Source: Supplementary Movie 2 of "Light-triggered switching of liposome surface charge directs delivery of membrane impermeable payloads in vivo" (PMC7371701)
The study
The authors make liposomes from two lipids, DOPC and a light-sensitive (photocaged) cholesterylamine lipid, designed so that UV light changes their surface charge from near neutral to cationic. They inject them into the blood of living, anaesthetised 2-day-old zebrafish embryos and follow them before and during UV.

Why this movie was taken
It follows a cargo inside the liposomes. The liposomes are otherwise unlabelled and filled with sulforhodamine B (SR-B, 10 mM), a water-soluble, membrane-impermeable dye that is self-quenched at this concentration and brightens if diluted. White is SR-B fluorescence. One two-photon plane in the tail (boxed in the embryo cartoon) includes the dorsal aorta (DA), caudal haematopoietic tissue (CHT) and caudal vein (CV); DA and CV are labelled. Imaging began about 1 h after injection, at 1 frame per second. The clock (min:s) runs from -05:00 to 15:00; UV (370 nm) starts at 0:00 and is off only during camera exposures. A lightning bolt on the cartoon appears to mark UV. Stated field 200 x 200 µm, but the frame looks cropped; no scale bar. The embryo's strain is not stated for this movie.

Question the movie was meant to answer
Where is the SR-B signal, and do its brightness, distribution or movement differ before and during UV?

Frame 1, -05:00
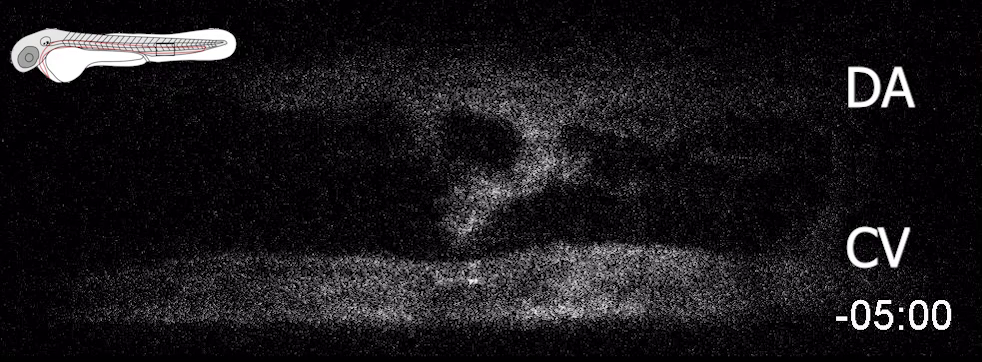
The tail circulation of the embryo carries the liposomes: in zebrafish at this age, the dorsal aorta takes blood tailward from the heart, and the caudal vein and the venous channels of the CHT return it. The vein and CHT are lined partly by scavenger endothelial cells, which, with nearby macrophages, clear many particles from blood. Near-neutral liposomes can escape much of this clearance, whereas cationic ones tend to adhere to the negatively charged endothelial surface. The experiment will test whether UV uncaging triggers such a switch in circulating liposomes, and whether their SR-B cargo stays inside or spills out.

Now, before UV, the cargo is still mostly within the blood space about an hour after injection. SR-B gives a dim, diffuse signal through the caudal vein, a fainter one in the aorta, and fills an oblique channel crossing the CHT, while the surrounding tissue stays dark. That fits freely circulating liposomes holding self-quenched dye, although one frame cannot show flow, and a little leaked dye could contribute. The vessel walls show no continuous bright lining, so widespread adhesion is not evident. A small bright spot in the vein may be a liposome cluster or cargo already taken up by a cell.

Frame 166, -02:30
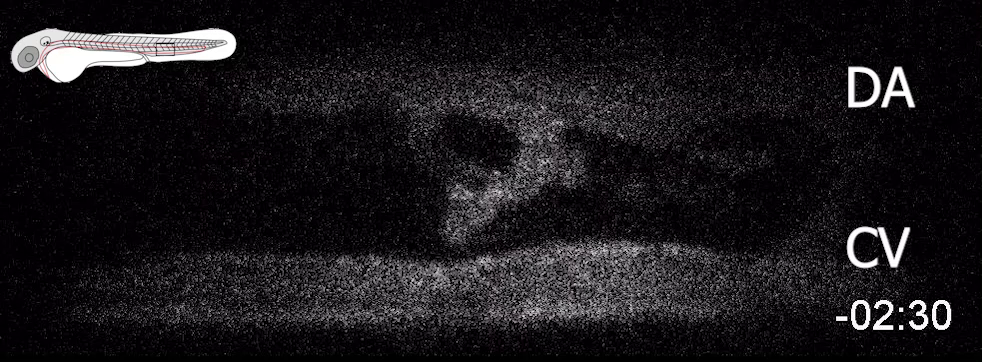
The liposomes remain in a steady pre-UV state, with their cargo spread through the blood and no sign of progressive capture or release. Over two and a half minutes SR-B stays diffuse in the caudal vein, the CHT channel and, more faintly, the aorta. The vessel walls gain no lasting bright lining and the tissue between vessels stays dark, so neither widespread adhesion nor a burst of dye dequenching is under way. Imaging alone therefore does not visibly trigger either one; the vein dims by only a few per cent, too little to call clearance or bleaching.

The bright spot in the vein had gone within about 3 seconds, and other small spots appeared just as briefly in the channel and vein. This makes fixed uptake by a vessel-wall cell less likely than I suggested earlier. The spots are more probably liposome clusters, or blood cells carrying cargo, passing through the plane. Bright and dim patches in the channel and vein also change between moments about 3 seconds apart, as moving, unevenly filled blood would, although its direction and speed cannot be tracked at this interval.

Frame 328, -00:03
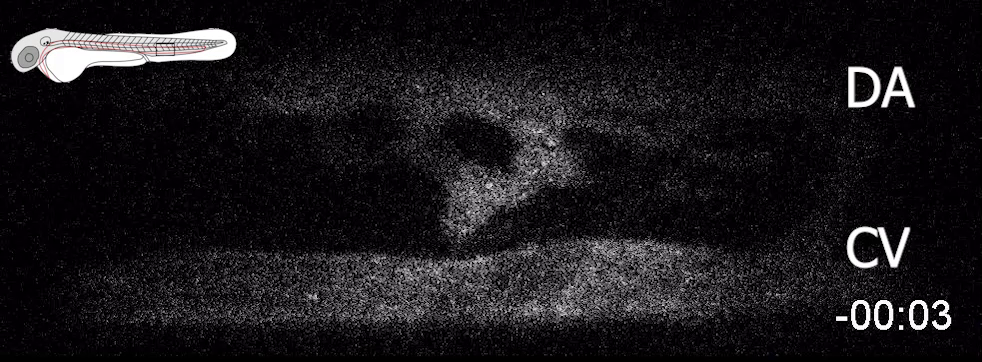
The liposomes reach the end of the pre-UV period still circulating with their cargo held in the blood, and the system has not visibly changed. SR-B remains dim and diffuse in the caudal vein, the CHT channel and the aorta, with no lasting lining on the vessel walls and no spread into the tissue between them. That makes nearly five minutes of baseline in which the vein dims by only about a tenth, so a large, sustained change soon after UV starts would be hard to put down to drift or to imaging alone.

The end of the CHT channel nearest the vein brightens repeatedly, at about -01:52, -01:41, -01:16 and -01:03, but each bright patch fades or shifts by the next moment, about 3 seconds later. Nothing is held there. Packets of cargo-rich blood, liposome clusters or cargo-bearing blood cells passing through a narrow, uneven channel would look like this. It is unlike endothelial capture, in which a spot should stay at one place on the wall.

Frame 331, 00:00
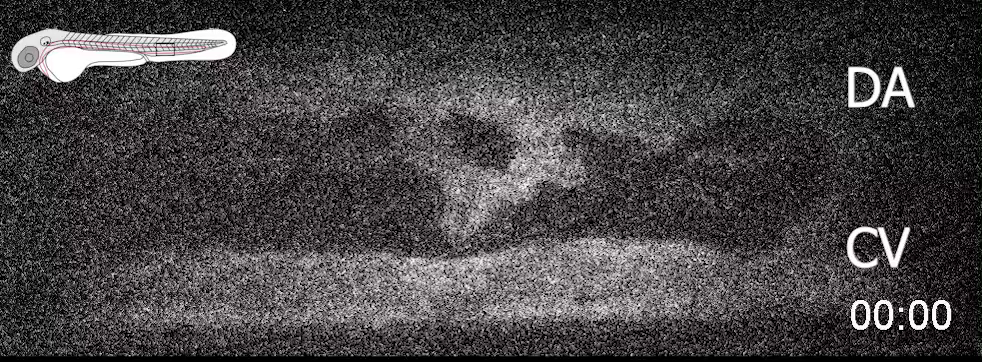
The liposomes show no clear biological response at the moment the clock reaches UV onset: SR-B keeps the same distribution through the caudal vein, the CHT channel and, more weakly, the aorta, with no bright lining on the vessel walls and no new lasting clusters. The image does brighten abruptly within three seconds, but dark tissue between the vessels and the area beyond them rise along with the blood. Dye released from liposomes should brighten the blood first and sharpen its contrast with tissue, whereas here that contrast falls. The jump is therefore more likely stray UV, UV-excited tissue fluorescence or a change in detection or display than a flood of leaked cargo, although a small rise in the blood could be hidden beneath it.

Uncaging may just be starting, but one frame cannot show it. The test is whether blood or wall signal changes relative to the surrounding tissue from here on.

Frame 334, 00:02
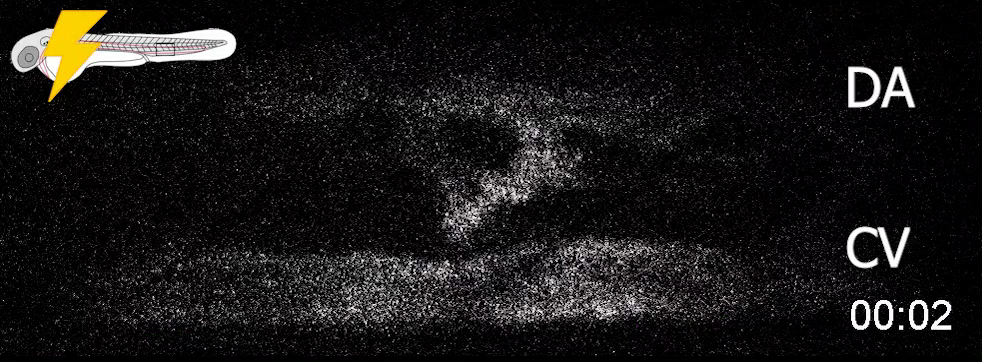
The liposomes show no clear release or capture in the first two seconds of UV. SR-B still fills the caudal vein, the oblique CHT channel and, more weakly, the aorta, and no continuous bright lining has formed on the vessel walls. The field-wide brightening at UV onset has already gone, leaving the tissue between the vessels dark again. Dye released throughout the blood would be unlikely to vanish this quickly or to brighten avascular tissue equally, so the flash was most likely UV or UV-excited light reaching one exposure and not a cargo event.

The vein is now roughly a fifth dimmer than just before UV, and the aorta about a third, while the CHT channel hardly changes and the image becomes grainier. That step is too sudden for liposomes to have been cleared from the blood and is probably a change in detection once exposures alternate with UV, so later dimming should be judged from this new level. The vein's patchiness is no more than was seen before UV.

Uncaging is probably just beginning. Two seconds may be too little light to remove enough cages for the membrane to become strongly cationic, and any newly charged liposomes would still have to meet and bind the endothelium.

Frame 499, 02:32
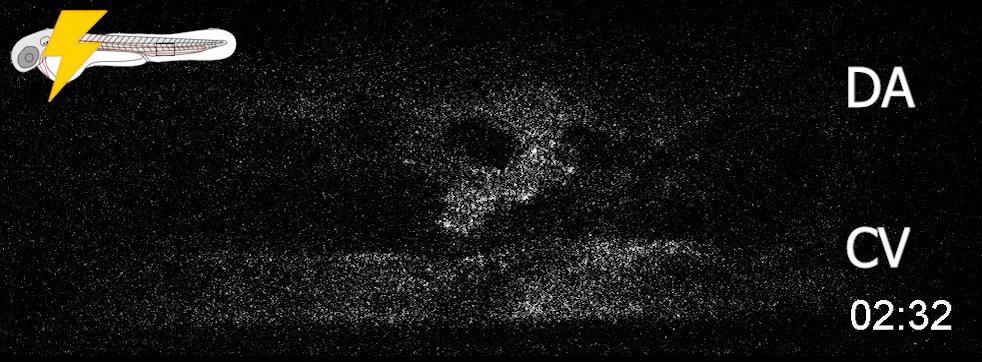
The liposomes may be starting to leave the flowing blood and settle on CHT walls, with no sign of their cargo spilling out. From the first seconds of UV to 02:32, SR-B falls by nearly a third in the caudal vein and aorta, but only by about a sixth in the CHT channel, which becomes grainier. The first spot that clearly lasts brightens on the channel's dorsal side from about 01:50. A second rises at the channel's end nearest the vein in the last ten to fifteen seconds. Spots on the ventral and tailward edges only flicker, much as they did before UV.

Fixed cargo is what early uncaging would predict: increasingly cationic liposomes stick to the endothelium and the circulating pool falls. The timing adds a caution, because the vein dims fastest in the first minute, before any lasting spot is visible in this plane. Liposomes may already be binding elsewhere in the circulation, or UV may be bleaching some dye, though uniform bleaching alone would not favour the channel.

Widespread release should brighten the blood through dequenching, but it grows dimmer and the tissue headward of the channel stays dark. The cargo therefore probably remains largely encapsulated.

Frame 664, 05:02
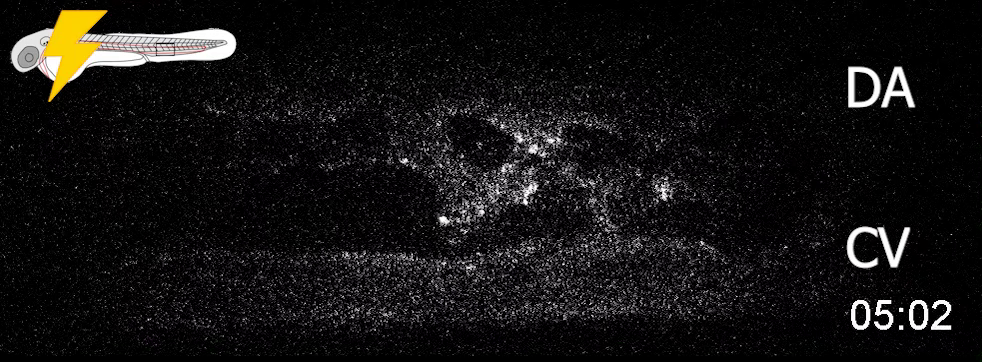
The liposomes now appear to be captured in the CHT, with cargo gathering at fixed sites while the circulating pool falls. Spots on the channel's dorsal side and at its end nearest the vein are held from about 02:40 and strengthen. A cluster farther tailward follows from about 03:10 and one on the ventral edge from about 03:45. A beaded line also forms along the ventral margin of the CHT headward of the channel. The diffuse signal in the vein and aorta fades meanwhile. Such persistence is unlike the brief passing patches seen before UV.

Uncaging has probably made enough liposomes cationic to bind endothelium, perhaps followed by uptake into endothelial cells or macrophages, which this movie cannot distinguish. Capture is patchy: the vein's dorsal edge shows only a faint, broken line. Tailward of the channel, the gap between CHT and vein gains faint strands and a haze, and by 05:02 is as bright as blood in the vein. Cargo bound to walls just outside the plane could do this, or a slow focus shift bringing a blood-filled channel into view.

Tissue headward of the channel stays dark, and the blood dims, which still argues against bulk release. Concentrated liposomes and local dequenching would both brighten spots.

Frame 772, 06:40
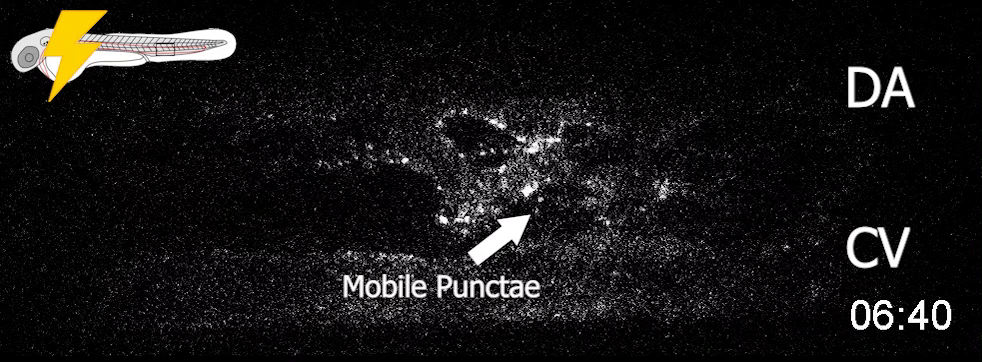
Captured cargo is building up along the CHT vessel walls, and some of it is probably being taken into cells. SR-B spots now outline more of the dark tissue island beside the channel, and the beaded line along the ventral margin of the headward CHT becomes denser, while the diffuse signal in the vein fades further. That continues the shift from circulating to wall-bound liposomes. The haze tailward of the channel holds its brightness while blood dims, which makes it more likely to be bound cargo than blood brought into view by a focus shift.

The authors' label points to mobile puncta at the channel's ventral edge. There, an elongated cluster becomes compact by about 05:35, and a small separate spot is visible just beyond it from about 06:08. Such short, local displacement would fit endosomes moving inside scavenger endothelial cells or a macrophage, but liposomes shifting along the wall could look similar. Other clusters barely move.

A few puncta also appear within the ventral part of the dorsal island and change arrangement over tens of seconds. They may lie in a cell there, or in endothelium just above or below this plane. The larger tissue area headward stays dark, so bulk release still looks unlikely.

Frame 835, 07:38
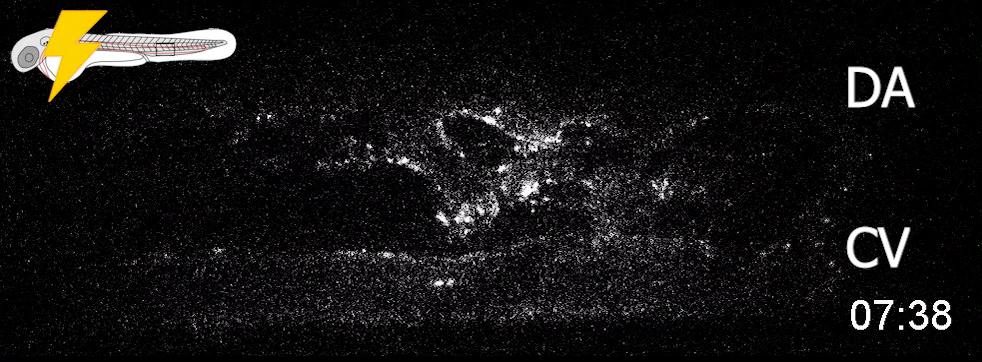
The CHT and caudal vein are now holding SR-B cargo along more of their walls, as expected if uncaged, cationic liposomes keep binding endothelium. The vein's dorsal wall, patchy at 05:02, now shows a thin, beaded line, strongest below the CHT headward of the channel and fainter tailward, as the blood signal beneath it stays weak. In the CHT, clusters nearest the vein become denser, and the walls around the dark tissue islands stay outlined.

Beside the large cluster on the channel's ventral edge, small puncta change number and position over seconds while the cluster stays put. The authors' arrow then moves to puncta on the dorsal island's aortic side. The puncta that had entered the ventral part of that island remain until about 07:10 and are gone by the time the arrow no longer covers them. Such local motion at separate sites supports my guess of endosomal traffic after uptake, although liposomes shifting along the wall remain possible.

A bright pair of spots in the vein lumen could be a passing aggregate or a cargo-bearing cell; the label covered that site earlier, so its arrival cannot be timed. Bulk release remains unlikely: cargo stays mostly punctate and the headward tissue dark.

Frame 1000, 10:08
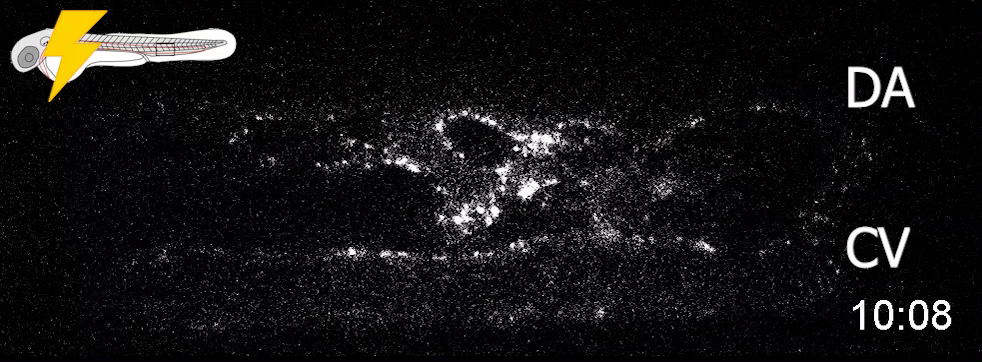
The CHT endothelium is now holding two populations of cargo, some fixed in place and some still rearranging, while the vein wall keeps collecting more. The authors mark immobile puncta on the aortic side of the dorsal tissue island and on the wall across the channel from it, and SR-B there keeps nearly the same outline for two and a half minutes. Liposomes stuck to the cell surface would look like this, though stationary endosomes could too.

At the channel's end nearest the vein, grainy signal resolves by about 09:19 into fewer, rounder, brighter puncta. Endothelial cells or macrophages are probably concentrating cargo in endosomes; clustering on the surface or local dequenching could also contribute.

The vein's dorsal wall sharpens into distinct bright spots as its lumen dims further, consistent with continued depletion from blood. Where the tailward haze meets this wall, a diffuse patch begins to brighten. The bright pair in the lumen was gone within about 3 seconds, and a larger bright body crossed near the ventral wall at about 08:00, favouring passing aggregates or cells. A few beads lie along the aorta's ventral edge, far fewer than on the CHT and vein. Most of the tissue stays dark, so bulk release still looks unlikely.

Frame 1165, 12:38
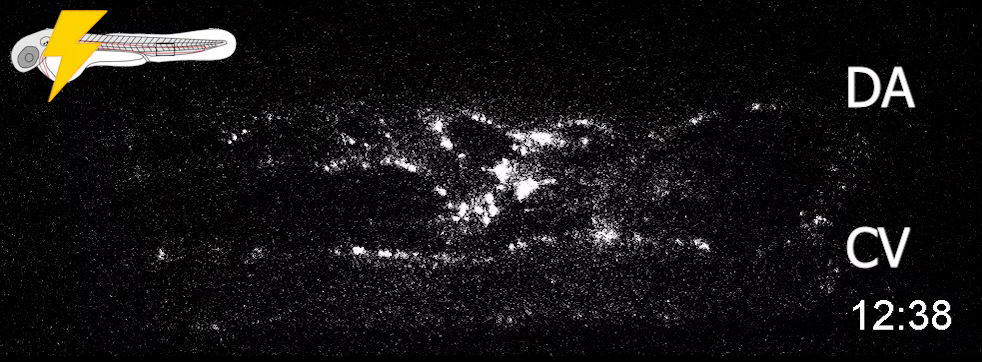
The CHT endothelium, perhaps with macrophages, is now consolidating captured cargo more than opening new capture sites. SR-B between the dorsal tissue island and the large ventral-edge cluster grows from a few grains into a compact, bright cluster, mostly by about 10:57, then enlarges until the two nearly touch. The beaded line on the island's aortic side thins to fewer separate spots, so not all of that wall stays as fixed as I suggested. Merging of endosomes after uptake would explain both changes, but continued liposome binding, surface clustering or local dequenching could contribute.

The rounded puncta nearest the vein largely hold their arrangement. Beads persist along the vein's dorsal wall, and its diffuse tailward patch brightens steadily. Signal in the blood weakens further, consistent with a shrinking circulating pool, though bleaching may add to it.

From about 12:05 to 12:13 a bright body travels through the CHT, from beside the new cluster to the channel's dorsal side and then headward along the island's aortic side, and is gone seconds later. It covers roughly 20 µm in 8 seconds, if the frame width is the stated 200 µm. A cargo-bearing blood cell or liposome aggregate moving slowly along the vessel would fit. Headward tissue remains dark, giving no sign of bulk release.

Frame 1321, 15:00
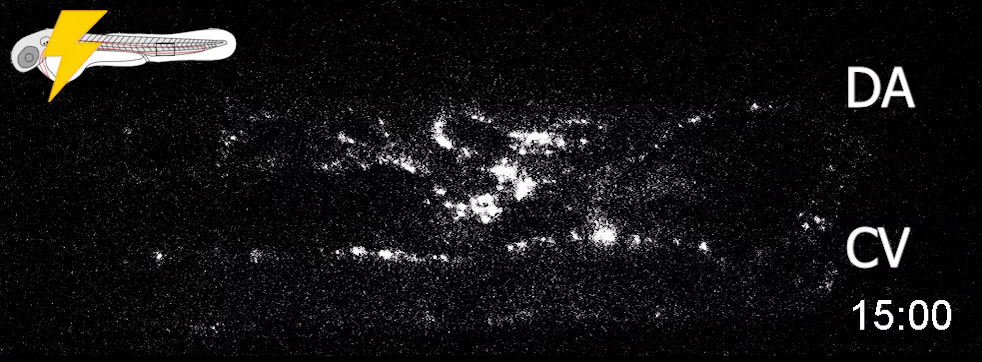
The CHT endothelium, perhaps with macrophages, ends the recording still consolidating captured cargo. At the headward end of the dorsal tissue island, separate SR-B spots fill in to a nearly continuous crescent by about 13:49 and remain so, and new puncta appear inside that island's margin in the last minute. Nearest the vein, the rounded puncta close up by small steps into a tight ring by 15:00, while the spot first held at the channel's very end fades. The ring is only about 5 µm across with a dark centre of 1 to 2 µm, if the frame width is the stated 200 µm. That is too small to enclose a nucleus, so clustered or fusing endosomes, or cargo around a small vacuole, fit better, although cargo on a cell surface is possible.

The vein's dorsal wall keeps its beads in place. Its tailward patch becomes one of the brightest sites and grows with a diffuse halo, as a cell accumulating cargo partly out of focus might. Blood in the lumen stays dim. The aorta has only sparse beads along its ventral edge, but this plane barely samples its walls.

Across the movie, a stable circulating pool gives way during UV to lasting capture, mostly in the CHT and vein here, consistent with uncaging to cationic liposomes. Most cargo probably arrived inside liposomes; local dequenching after uptake remains possible.

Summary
Near-neutral liposomes carry self-quenched SR-B through the tail circulation. From -05:00 to just before 0:00, their cargo stays diffuse in the caudal vein, CHT channel and, more faintly, the aorta, with only bright patches that pass within seconds. The field-wide flash at 00:00 has gone by 00:02, so it is unlikely to be cargo release; a sudden step down in the vein and aorta at that moment is probably a detection change.

During UV, uncaging probably makes the membranes cationic, so that liposomes bind endothelium. The first lasting CHT spots appear from about 01:50 to 02:30, and by 05:02 fixed clusters stand out while blood signal falls. By 07:38 cargo outlines the walls around the CHT tissue islands and beads the vein's dorsal wall. Some puncta then rearrange or merge into compact clusters through 15:00, which suggests uptake into endosomes of endothelial cells, perhaps with macrophages. The blood never shows a sustained brightening and the large tissue area headward stays dark, so bulk release is unlikely. Some puncta do appear within the dorsal island, and a haze fills the gap tailward of the channel.

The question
Before UV, SR-B is mostly in the blood (-05:00). During UV it leaves the blood and becomes bright, lasting puncta in the CHT and along the vein's dorsal wall (05:02, 07:38, 15:00). Local brightness rises, while the vein lumen falls to roughly a quarter of its level in the first seconds of UV. Some puncta move short distances, others stay fixed, and a bright body moves through the CHT at about 12:05 to 12:13.

The movie answers clearly that distribution and brightness differ, and partly that movement does, because blood flow is too fast to follow at these intervals. It answers the cause only partly, since it contains no control. In the paper's Supplementary Movie 1, which uses lipid-labelled liposomes farther headward, aortic signal falls by roughly three quarters during UV, whereas a panel marked Control loses only about a tenth to a fifth and gains no beaded walls. That supports capture, but the dye differs and the control carries no UV symbol, so UV bleaching of SR-B may still add to the dimming. Intensity alone cannot separate concentrated liposomes from local dequenching, and no marker shows whether cargo is inside cells.

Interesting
First, the vein captures cargo mainly along its dorsal wall, while its ventral wall holds only sparse spots at 15:00. Scavenger endothelial cells line the CHT and caudal vein [PMC9461706] and could contribute. However, their stabilin receptors are best known for taking up anionic particles [PMC9461706], and in Supplementary Movie 1 the aorta's walls also become beaded, so a more general charge-driven binding is as likely. I am fairly sure of the pattern in this plane and less sure of the cause. Imaging volumes in scavenger-endothelium reporters and in *stab1;stab2* double mutants would separate these.

Second, capture is obvious in the CHT by 05:02, but the vein wall fills in mainly afterwards. Slower flow or more binding sites in the CHT could favour early adhesion. I am moderately sure of the order. Mapping flow, and repeating after slowing the heart, would separate these.

Third, a diffuse patch on the vein's dorsal wall, where the tailward haze meets it, grows over the last seven minutes into one of the brightest sites. A macrophage or endothelial cell gathering cargo would fit, as would dye dequenching inside it, but I hold this loosely. Endosome and macrophage reporters would identify the cell, and SR-B lifetime imaging with a labelled lipid would show whether cargo dequenches there.

